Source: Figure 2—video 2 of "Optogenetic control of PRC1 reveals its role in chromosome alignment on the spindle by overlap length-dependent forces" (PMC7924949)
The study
The authors built a light-controlled system to take PRC1, a protein that crosslinks antiparallel microtubules in the bridging fibers between sister kinetochore fibers, off the spindle, and test what it does in chromosome positioning and segregation.

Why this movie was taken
It follows one live human U2OS cell from metaphase under the light protocol. Endogenous PRC1 was depleted by siRNA and replaced with opto-PRC1 (PRC1-tgRFPt-SspB, magenta). The cell also carries membrane-anchored iLID-CAAX, which is designed to bind opto-PRC1 under blue light. CENP-A-GFP marks kinetochores (cyan); SiR-tubulin marks microtubules (green). Single merged panel; the related still images are projections of three confocal planes. Dark or Light at upper right gives the blue-light state; the clock at upper left is in minutes, from 0 to 19. The protocol takes stacks every 60 s with blue pulses every 10 s. Scale bar 2 µm.

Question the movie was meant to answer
When blue light is used to relocate PRC1 starting in metaphase, how do the kinetochores behave as the cell divides?

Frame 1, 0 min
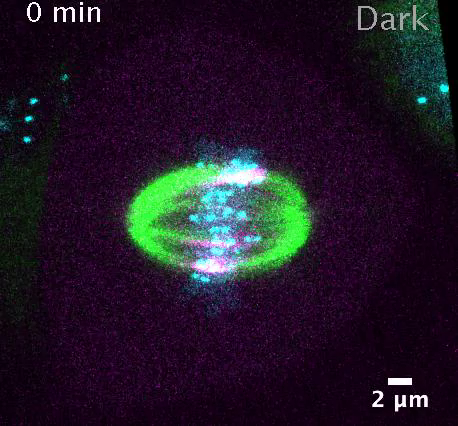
This U2OS cell is in metaphase, holding its chromosomes under balanced tension between two spindle poles. Each kinetochore is gripped by a k-fiber that runs to its pole. Bridging fibers, antiparallel bundles crosslinked by PRC1, link sister k-fibers like a strut, and in other work they balance tension between the sisters and help push the spindle apart in anaphase.

Here SiR-tubulin outlines a closed, bipolar spindle about 15 µm long, and CENP-A marks kinetochores, many in recognisable sister pairs, gathered in a band across the equator. A few pairs sit slightly off-centre, so alignment is good but not perfect. Opto-PRC1 is concentrated in short stripes among the kinetochores, brightest in the outer bundles, with a weak haze in the cytoplasm and no clear enrichment at the cell edge. That is the location expected of bridging-fiber overlaps, so the replacement protein appears to bind its normal sites, and it has not yet been recruited in this dark state.

Blue light should let iLID-CAAX capture opto-PRC1 at the membrane, draining the overlaps while leaving k-fibers attached. The test is whether kinetochores then stay aligned, and whether sisters separate normally, without the crosslinker.

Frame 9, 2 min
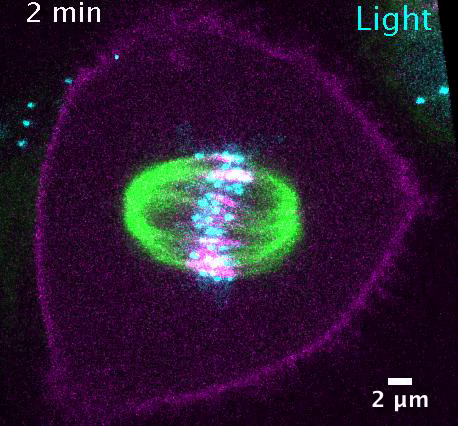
Blue light has switched on the membrane trap, but the bridging fibers have not yet visibly lost their crosslinker. By 1 min opto-PRC1 lines the whole cell cortex, where there was almost no enrichment in the dark, so illuminated iLID-CAAX is capturing the SspB tag within a minute.

The opto-PRC1 stripes between the kinetochores persist and are even brighter at 1 and 2 min than in the dark, though the spindle has shifted, so different bundles may now be in the imaged planes. The cytoplasmic haze also brightens a little instead of draining, so the movie does not show the membrane loading at the expense of the free pool. In RPE1 cells PRC1 on metaphase overlaps exchanges within seconds, at least for the mobile half (PMC8500333). Slow unbinding alone is therefore unlikely to hold the stripes for minutes; rapid rebinding, a less mobile fraction or limited trap capacity could.

Meanwhile the spindle stays bipolar and about 15 µm long, and kinetochores remain in an equatorial band with no sister separation. This is still metaphase with PRC1 on the spindle, so the good alignment does not yet test its removal.

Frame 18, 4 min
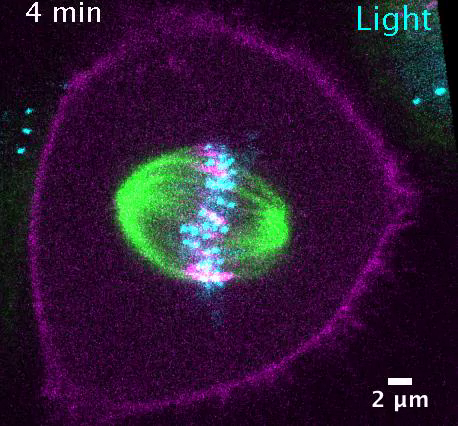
The bridging fibers have started to lose opto-PRC1, but only partly and unevenly. Over these two minutes the stripes among the kinetochores become fewer and dimmer: the bright bundle on one flank of the spindle fades, especially by 4 min, and the other shrinks but stays strong. The bright stripe area falls by about 40%, while opto-PRC1 stays clear along the plasma membrane. Loss over minutes fits a trap that must compete with the overlaps, recapturing molecules that would otherwise rebind, until the balance shifts to the membrane. The spindle has also tilted, so some of the loss may come from bundles leaving the imaged planes.

The spindle stays bipolar at about 14 to 15 µm, so the k-fibers still hold it together. Kinetochores remain in an equatorial band without anaphase separation. A central cluster lies nearer one pole, but the whole set is not spreading: its scatter along the spindle axis falls from about 1.5 to 1.0 µm. Alignment is therefore not weakening yet as PRC1 starts to leave, although tilt and normal oscillation also affect this projected spread.

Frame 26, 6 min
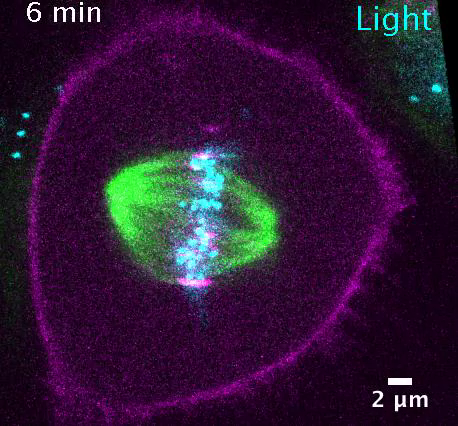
The bridging fibers keep losing opto-PRC1. By 6 min the broad patch on one flank and the bundle in the middle of the spindle have shrunk to small remnants. The strongest outer bundle still holds a bright stripe, but it is thinner and has shortened from about 4 to 3 µm. The bright stripe area has halved again since 4 min, while the plasma membrane stays lined with captured protein, which fits a trap slowly winning over the overlaps. Spindle rotation may again have moved some bundles out of the imaged planes. A shorter PRC1 zone could mean a shorter antiparallel overlap, or simply too few molecules left to mark its ends.

The spindle stays bipolar at about 14 to 15 µm, so partial loss of the crosslinker has not collapsed it. Kinetochores remain in an equatorial band that turns with the spindle, with no anaphase separation. Their scatter along the spindle axis stays near 1 µm, as at 4 min, so no loss of alignment is detected despite the loss of PRC1. Sister pairs are harder to resolve, possibly through reduced tension, but crowding or defocus could look the same.

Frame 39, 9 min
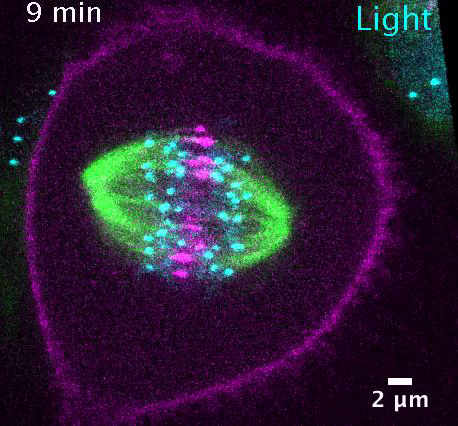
The cell has entered anaphase, and the spindle midzone is regaining opto-PRC1 even though the light is still on. Kinetochores stay in a band at 7 min. By 8 min some have moved off it, mainly at the spindle's flanks, and by 9 min CENP-A forms two groups about 5 µm apart. Cohesin has therefore presumably been cleaved, though each group is ragged. The poles have also moved apart, from about 14.5 to 18 µm, so k-fiber shortening alone cannot explain the separation. Sliding of bridging microtubules probably contributes; in RPE1 cells early spindle elongation survives PRC1 depletion (PMC8098747), so it is no proof of PRC1 action.

Opto-PRC1 on the spindle is lowest at 7 min, although two compact patches already stand out just beyond one flank. It edges up at 8 min and about doubles by 9 min, as bright stripes between the groups, while the membrane stays lined. In HeLa cells PRC1 also increases on the spindle at this transition (PMC4728446). Falling Cdk1 activity probably strengthens its binding enough to outcompete the trap; KIF4A is an unlikely first cause, since in RPE1 cells it reaches the midzone only about 4 min into anaphase (PMC8500333). Segregation here therefore tests partial metaphase depletion, not anaphase without PRC1.

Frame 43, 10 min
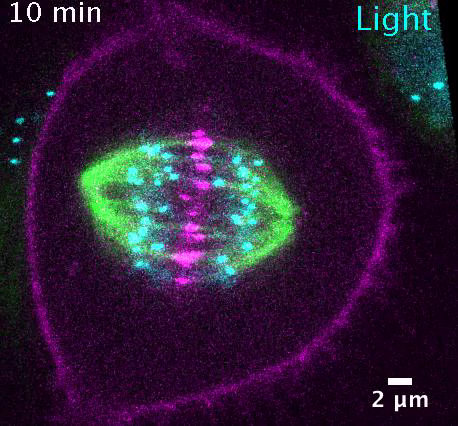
The cell is now in full anaphase, and its sister kinetochores are moving poleward quickly. The two CENP-A groups go from about 5 to 8 µm apart in one minute, while the poles stay about 18 µm apart. Most of this step therefore comes from shortening of the distance between kinetochores and poles, as expected if k-fibers depolymerize. Sliding of bridging microtubules could still contribute if k-fibers also lose subunits at the poles, and spindle tilt could hide some elongation.

Opto-PRC1 now forms a nearly continuous row of short stripes across the equator, including small ones in the formerly sparse middle. This supports the earlier idea that anaphase overlaps outcompete the membrane trap, which is still loaded under light. Most kinetochores have left the midzone, but stragglers exist on both sides. One, just on the pole-facing side of a PRC1 stripe, trails its group by about 2 µm, and a few in the opposite group trail by about as much. None sits on the equator, so this is uneven segregation, not yet established lagging chromosomes. No cleavage furrow is visible.

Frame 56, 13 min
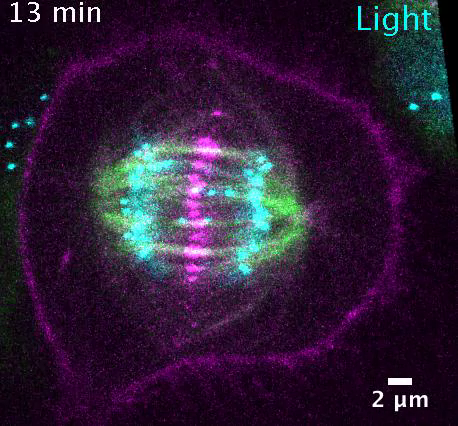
The cell is moving from chromosome separation into midzone building and early cytokinesis. The CENP-A groups move from about 8.5 to 9.5 µm apart by 11 min, then only to about 10 µm by 13 min, while the poles stay about 18 µm apart. Fast poleward movement is therefore ending, with little visible spindle elongation.

Several kinetochores remain behind. At 11 min two CENP-A spots flank one PRC1 stripe about 1.4 µm apart, with more strung toward one group; by 13 min another pair flanks a second stripe 2.2 µm apart. These now qualify as lagging. They could be merotelic kinetochores pulled from both poles, or sisters parting late. About 18% of human cells show such lazy kinetochores without any depletion (PMC8668953), so PRC1 loss need not be the cause.

SiR-tubulin weakens near the poles and strengthens in bundles between the groups, and from 12 min microtubules arc outside the spindle toward the equatorial cortex. Opto-PRC1 crosses the equator more continuously while the membrane signal falls by roughly 40%, so protein may be moving from trap to midzone. The equatorial cortex moves inward by about 3 µm on one side and about 1 µm on the other, probably an asymmetric early furrow.

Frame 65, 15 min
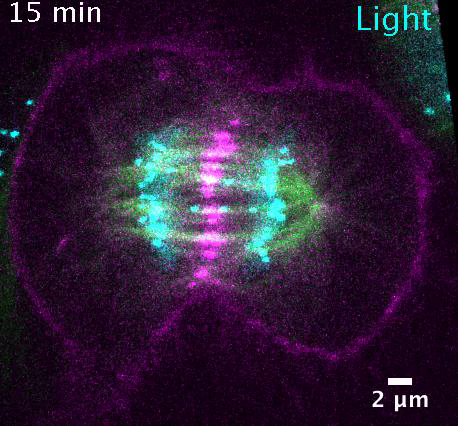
The cell is now in active cytokinesis while separation of the main chromosome groups has essentially stopped. One side of the equatorial cortex, lined by trapped opto-PRC1, moves inward by about 2.5 µm by 14 min and nearly 4 µm more by 15 min, reaching the edge of the midzone. The opposite side indents only slightly, which confirms the asymmetric furrow suspected earlier. The driver is probably an actomyosin ring activated by RhoA signals from midzone and astral microtubules. Opto-PRC1 patches now extend right up to the furrow tip, while the membrane keeps only part of its earlier load, so the midzone still outcompetes the trap under light.

The cell lengthens by about 3 µm, yet the CENP-A groups stay about 10 µm apart and the outline of the fading spindle about 18 µm long, so the cell reshapes without spindle elongation. The lagging kinetochores are barely catching up: the pair flanking a PRC1 stripe widens only from about 2.2 to 2.6 µm, and others still trail toward one group. Merotelic attachment would explain this near-stall, but so would sister chromatids that part late, and the furrow is closing before they clear.

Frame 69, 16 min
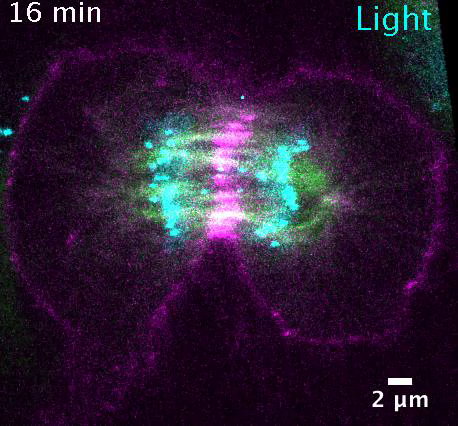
The cleavage furrow is now gathering the midzone bundles as it closes. Its deep side advances about 4 µm in one minute, similar to the previous step, while the opposite side remains a shallow notch. The row of opto-PRC1 overlaps shortens across the equator from about 14 to 11 µm, mostly at the furrow end. Separate patches there are replaced by a dense block against the furrow tip, next to a bundle rich in SiR-tubulin. Contraction of an actomyosin ring probably pushes these bundles together, an early step toward a midbody. Crowding explains the block's position and probably much of its brightness, but the signal saturates there, so further PRC1 recruitment cannot be excluded; some trapped membrane protein may add to it.

The main CENP-A groups stay about 10 µm apart, so ingression does not drive further segregation. Several small CENP-A spots remain near the equator. What is probably the same pair still flanks a PRC1 stripe, dimmer but now about 3 µm apart, continuing its slow widening from 2.6 µm. These sisters or sister fragments may therefore be inching apart, though the dimming leaves their identity uncertain and they are far from their groups.

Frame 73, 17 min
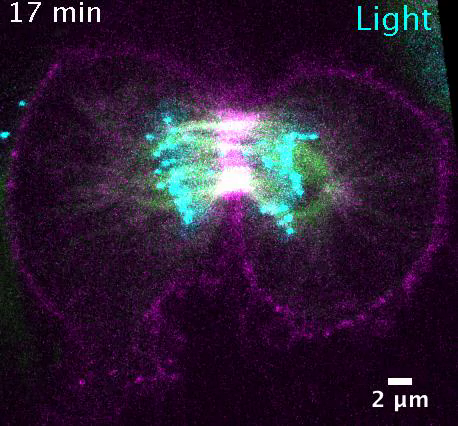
The cleavage furrow is still closing from one side and compacting the midzone bundles. Its tip advances about 3.5 µm, a pace similar to the last step, while the opposite cortex stays a shallow notch. Behind the tip, the two daughter membranes now run as one line about 5 µm long, so the daughters are already pressed together there.

The opto-PRC1 row shortens from about 11 to 7 µm. SiR-tubulin rises with PRC1 in the dense block at the furrow tip and in a bundle on the opposite flank. Gathering by the ring explains the block, but that flank has barely been squeezed, so its bundle probably also gained or stabilised microtubules, unless it moved into focus.

The CENP-A groups stay about 9 to 10 µm apart, and the furrow has passed between their near ends without visible kinetochores in its path. A few faint spots remain near the equator, overlapping the PRC1 zone, so clearance of the laggards is still unproven.

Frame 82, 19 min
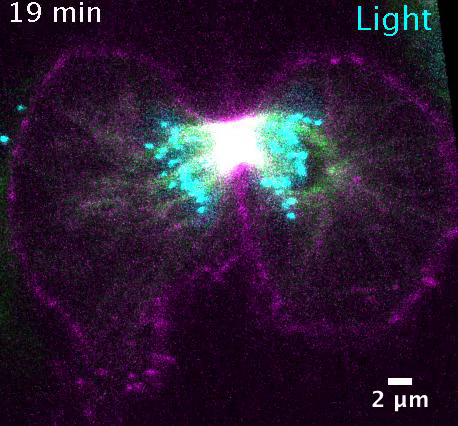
The cleavage furrow has squeezed the midzone into a single compact bridge, the precursor of a midbody. The PRC1 overlaps shorten across the equator from about 7 to 4 µm, and the separate bundles seen at 17 min fuse into one dense block rich in SiR-tubulin. The deep furrow tip slows to roughly 1.5 µm and then 1 µm per minute, probably because packed microtubules resist the ring. The opposite cortex now also closes in, by about 1 µm or more, and lies against the bundle. Behind the deep tip, the apposed daughter membranes reach about 7 µm.

Opto-PRC1 stays concentrated in this bridge under continued light, while the membrane keeps only about a third of its peak signal, so the trap does not prevent central-spindle assembly. In RPE1 cells PRC1 exchanges ever more slowly as these overlaps compact (PMC8500333), which would put it further beyond the trap's reach. The bridge is saturated, so crowding, new PRC1 and added microtubules cannot be told apart.

The CENP-A groups remain ragged and about 9 to 10 µm apart. Any laggards inside the bridge would be hidden by its signal, so their fate stays unknown. Abscission is not seen.

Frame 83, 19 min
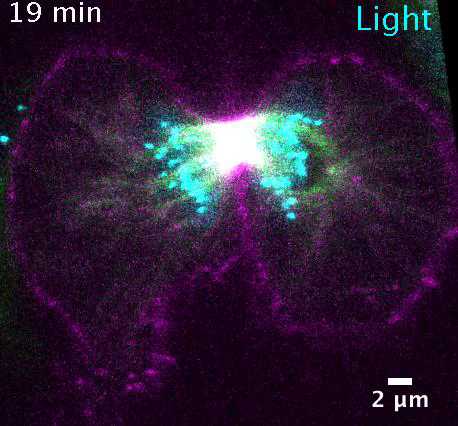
The cell shows no new biology here: the clock still reads 19 min, and the furrow, the PRC1-rich bridge and every resolved kinetochore are unchanged, so this is the last time point held on screen. It cannot be read as a pause in cytokinesis.

The movie therefore ends with the two daughters still joined by a compact bundle of microtubules and opto-PRC1, while the lit membrane keeps only a minority of its peak load. Across the whole sequence, the light drained PRC1 only partly from the metaphase bridging fibers, and the anaphase midzone then recovered it as the membrane dimmed. Kinetochore alignment did not worsen during the depletion. The sisters still separated into two groups, raggedly and with several kinetochores left behind. That fits a role for PRC1 in orderly segregation, but one cell without a dark control cannot establish it. Whether the laggards cleared the bridge, and whether abscission succeeded, stays open.

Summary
In metaphase, k-fibers hold kinetochores at the equator, while PRC1-crosslinked bridging fibers link sister k-fibers. At 0 min (dark), opto-PRC1 sat in stripes among roughly aligned kinetochores on a spindle about 15 µm long. Under light it lined the membrane by 1 min. The bridging-fiber stripes faded more slowly and unevenly, reaching their minimum at 7 min with one strong outer bundle left. Metaphase PRC1 exchanges within seconds in RPE1 cells (PMC8500333), so this delay probably reflects rebinding, a less mobile fraction or limited trap capacity rather than slow unbinding alone.

Sisters began separating around 8 min. Their groups were about 5 µm apart at 9 min and 8 µm at 10 min, then slowed to about 10 µm by 13 min. The poles moved from about 14.5 to 18 µm apart, mostly before 10 min. Spindle opto-PRC1 began to rise at 8 min and about doubled by 9 min under continued light, probably because anaphase regulation strengthens its binding; the membrane signal fell from about 11 min. Several kinetochores lagged. From about 13 min a lopsided furrow ingressed, gathering the overlaps into one dense bridge by 19 min.

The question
The kinetochores stayed in an equatorial band while PRC1 was partly removed, and their scatter along the spindle axis narrowed from about 1.5 to 1.0 µm. They then separated into two ragged groups, leaving several behind. Partial removal therefore blocked neither anaphase onset nor bulk segregation in this cell.

The movie answers the question partly. Frames from 0 to 7 min show recruitment, incomplete depletion and no worsening of alignment; 8–10 min show separation; 11–13 min show the laggards. It describes behaviour under the protocol, but cannot show that PRC1 loss caused the raggedness: alignment was imperfect beforehand, the spindle tilted, there is no dark control here, and about 18% of human cells have lazy kinetochores without any depletion (PMC8668953). PRC1's return also means this is not anaphase without PRC1. The laggards' fate is hidden by 19 min.

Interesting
1. The midzone regained opto-PRC1 under light from 8–9 min, and the membrane dimmed from about 11 min to roughly a third of its peak by 19 min, while the average signal over the cell did not fall. Anaphase overlaps may outcompete the trap and draw protein back from it. The return and the dimming are clear; direct transfer is likely but unproven, since saturation and cell reshaping limit the accounting. Photoactivating membrane PRC1 at anaphase, with Cdk1 or KIF4A perturbed, would test it.

2. At 11 and 13 min pairs of CENP-A spots flanked PRC1 stripes, with others trailing toward one group. One pair widened slowly, from about 2.2 µm at 13 min to 3 µm at 16 min. They may be merotelic kinetochores pulled from both sides, or sisters that parted late. Lagging is well supported, its cause only a guess. Super-resolution imaging of their microtubules, and lagging rates in light, dark and light without iLID-CAAX, would test it.

3. The furrow ingressed mainly from one side, with the opposite cortex closing late. Off-centre spindle placement, adhesion or neighbours could bias contractility; so could membrane-held PRC1, though it lined both sides. The asymmetry is clear in this plane, its cause unknown. Full-volume imaging of active RhoA and myosin, with and without light, would distinguish these.

